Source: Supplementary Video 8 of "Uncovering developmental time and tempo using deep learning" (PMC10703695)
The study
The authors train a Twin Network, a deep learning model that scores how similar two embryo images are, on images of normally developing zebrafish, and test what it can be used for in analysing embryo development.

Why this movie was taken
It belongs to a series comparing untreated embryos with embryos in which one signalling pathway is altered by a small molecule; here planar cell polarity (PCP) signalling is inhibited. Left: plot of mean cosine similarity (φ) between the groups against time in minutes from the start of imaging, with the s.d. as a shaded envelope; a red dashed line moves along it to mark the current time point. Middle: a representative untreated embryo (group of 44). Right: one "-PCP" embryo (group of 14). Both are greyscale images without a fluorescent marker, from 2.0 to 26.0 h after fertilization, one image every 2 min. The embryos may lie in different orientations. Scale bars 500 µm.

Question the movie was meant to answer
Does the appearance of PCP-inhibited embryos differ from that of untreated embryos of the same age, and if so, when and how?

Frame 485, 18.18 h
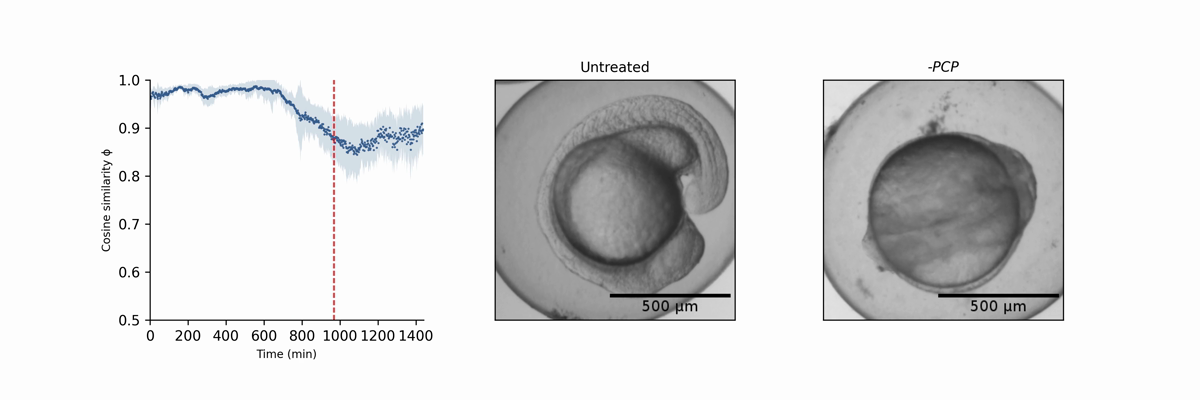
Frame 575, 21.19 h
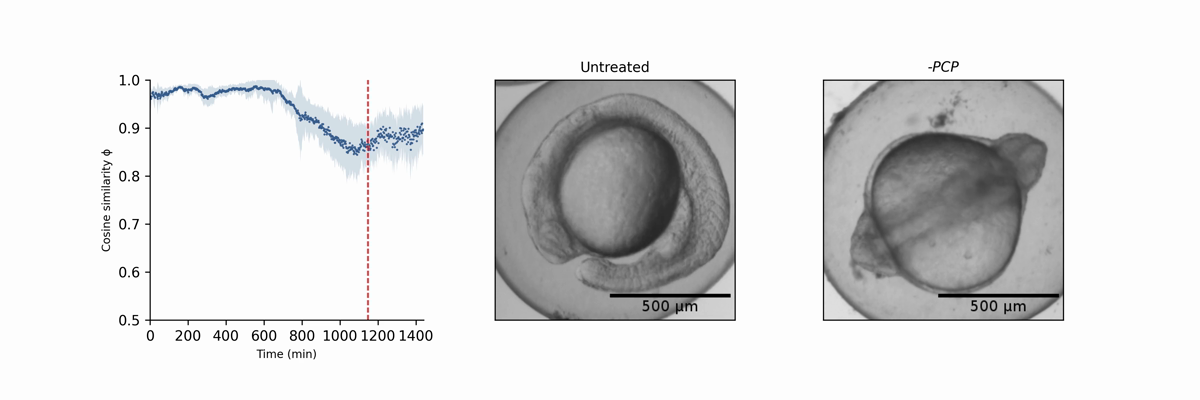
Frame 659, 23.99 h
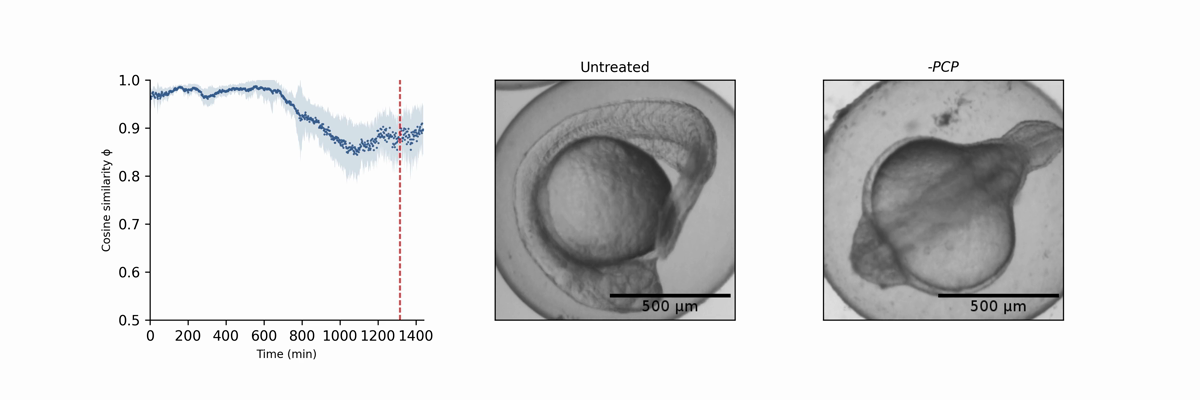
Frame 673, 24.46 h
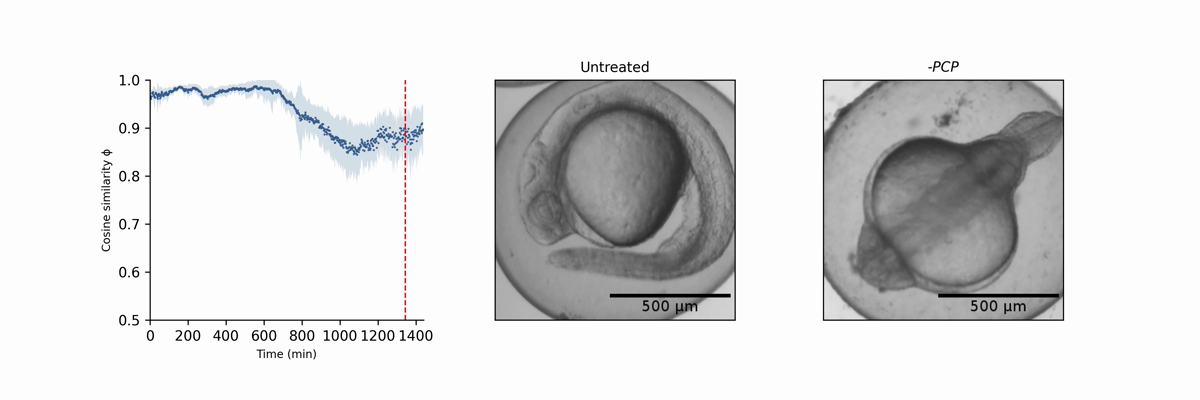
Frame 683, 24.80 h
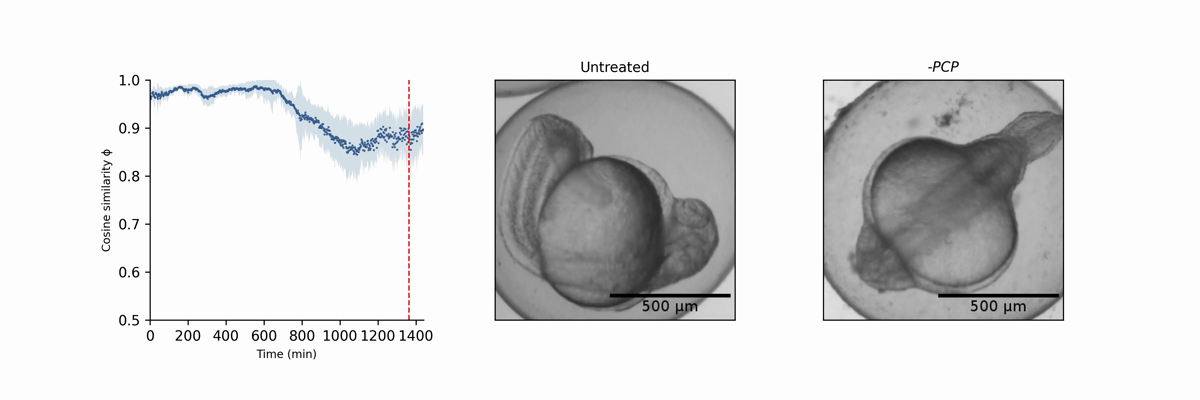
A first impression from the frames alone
Diffuse parallel bands on the yolk merge late into one narrower axis, as if convergence were delayed rather than absent. Seen: at about 17 to 18.5 h the -PCP yolk face carries broad, blurred, roughly parallel bands. By 20.5 to 21 h these read as one diagonal band joining the two ends, and by 24 h it is darker and better defined, with no further roll apparent in the sampled frames. Established: in PCP and non-canonical Wnt mutants the axial and paraxial tissues start broad. Inference: left and right tissue columns may still be closing on the midline 7 to 10 h after gastrulation, through residual PCP signalling, loss of drug activity or a PCP-independent process. Focus change, thickening tissue and slow rotation are rival explanations.

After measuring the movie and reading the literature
One flank of a PCP-inhibited axis narrows late
In the one zebrafish embryo shown after planar cell polarity inhibition, two dark lines along the back drew together by about a third to a half between 18 and 21 hours, but without an untreated back view this may be ordinary tissue compaction rather than delayed convergence.

The evidence is one unlabelled embryo of fourteen, and the control that matters, an untreated embryo seen from the back at 17-21 h, was not found in the four other movies opened. That limits everything below.

The back of the embryo faces the camera only after an abrupt roll at 16.4-16.7 h, so the width at the end of gastrulation is unknown. From then on, broad parallel lines cross the yolk between head and tail and run continuously in kymographs. An untreated embryo briefly shows similar bands, so bands themselves are ordinary.

Merging is only partly right. Near the head an upper and an inner lower line keep 80-90 µm apart until the inner one fades in place. An outer lower line then closes on the upper one, from 164 µm at 18.0 h to 88 µm at 20.5 h, after which the gap holds and widens to 126 µm by 25.5 h. Repeated in six disjoint windows along the axis, at three assumed angles, the gap falls clearly in five; the sixth changes by about a sixth. The line seeds there were chosen after a looser attempt gave a clear fall in only two of seven windows. A pale strip between dark lines persists to 24 h, so no single merged band forms.

Results also speak against symmetric convergence. In the tailward window the gap above the upper line widens from 40 to 109 µm while the lower gap narrows, and where total width can be measured, from 20.5 h, it is steady at about 200-260 µm. A roll is present and contributes. As a sole cause it is unlikely, because the upper and outer lines would need about 14° and 28° and the fall survives sphere correction. Thickening with clearing of the flank remains a serious rival, since contrast rises over the same hours.

Even if tissue does move medially, delay by PCP loss is not shown. Normal presomitic mesoderm loses about half its width from the 16-somite stage (PMC7612712), which may suffice. That PCP loss slows midline convergence is published for neural tissue at earlier stages (PMC10659374; PMC2791883). The source paper plots similarity only.

I hold real narrowing of one flank at about 0.5, and PCP-dependent delay at 0.2. Labelled somites and notochord imaged dorsally from 10 to 22 h in treated and untreated siblings would decide it.

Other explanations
1. Normal compaction. PMC7612712 (opened) measured presomitic mesoderm width falling by about 50% in normal embryos from the 16-somite stage, about this age (age match is established knowledge). Against: the profiles here cover trunk over the yolk, not clearly presomitic mesoderm. This removes the need for 'delayed' but not the narrowing. 0.3.
2. Thickening and clearing: lateral tissue thins and becomes transparent, without net medial movement. For: contrast rises over the same hours, line B fades in place. Against: C is a moving dark line in 5 of 6 windows. 0.3.
3. Roll or tilt. For: roll is shown; the upper gap widens tailward while the lower narrows, as a roll of layers at different depths could do. Against: ±8° and sphere correction leave the fall. As main cause 0.15.
4. Line-identity switch or focus. For: poor seeding broke the result. Against: B and C are visible together at 18.0-18.5 h and C moves continuously. 0.05.

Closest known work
Nearest: PMC10659374 (opened): vangl2-deficient zebrafish have wide, late-fusing neural folds, and pineal domains that are wider early but not significantly so by the 8-somite stage. Same: delayed rather than absent convergence after PCP loss. Differs: forebrain, genetic loss, several hours earlier.
PMC2791883 (opened): review saying neural plate convergence is slower in PCP-defective embryos. PMC3623869 (opened): same statement. Both neural and earlier.
PMC7612712 (opened): normal presomitic mesoderm loses about 50% of width and height from the 16-somite stage, without oriented intercalation; an ordinary cause for late narrowing.
PMC10250202 (opened): source dataset; -PCP gives a shortened and widened axis; no late narrowing in passages read.
PMC7250581 (opening only): Nodal and PCP in gastrula convergence.
Left as new: only the timing (18-21 h) in trunk tissue of one drug-treated embryo.

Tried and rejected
Automatic yolk circle fit failed when the yolk deformed; fixed centre and radius used. Variance-based axis angle was noisy; replaced by smooth hand-set angle with ±8° test. Four-edge path tracking jumped between lines. Automatic edge picking was unstable before 20 h and in the head-side window throughout. Unconstrained line seeding gave mixed or failed tracks; a check used seeds chosen after seeing a check, so it is not a blind test. An early impression of constant spacing (inner lines only) was corrected by following line C.

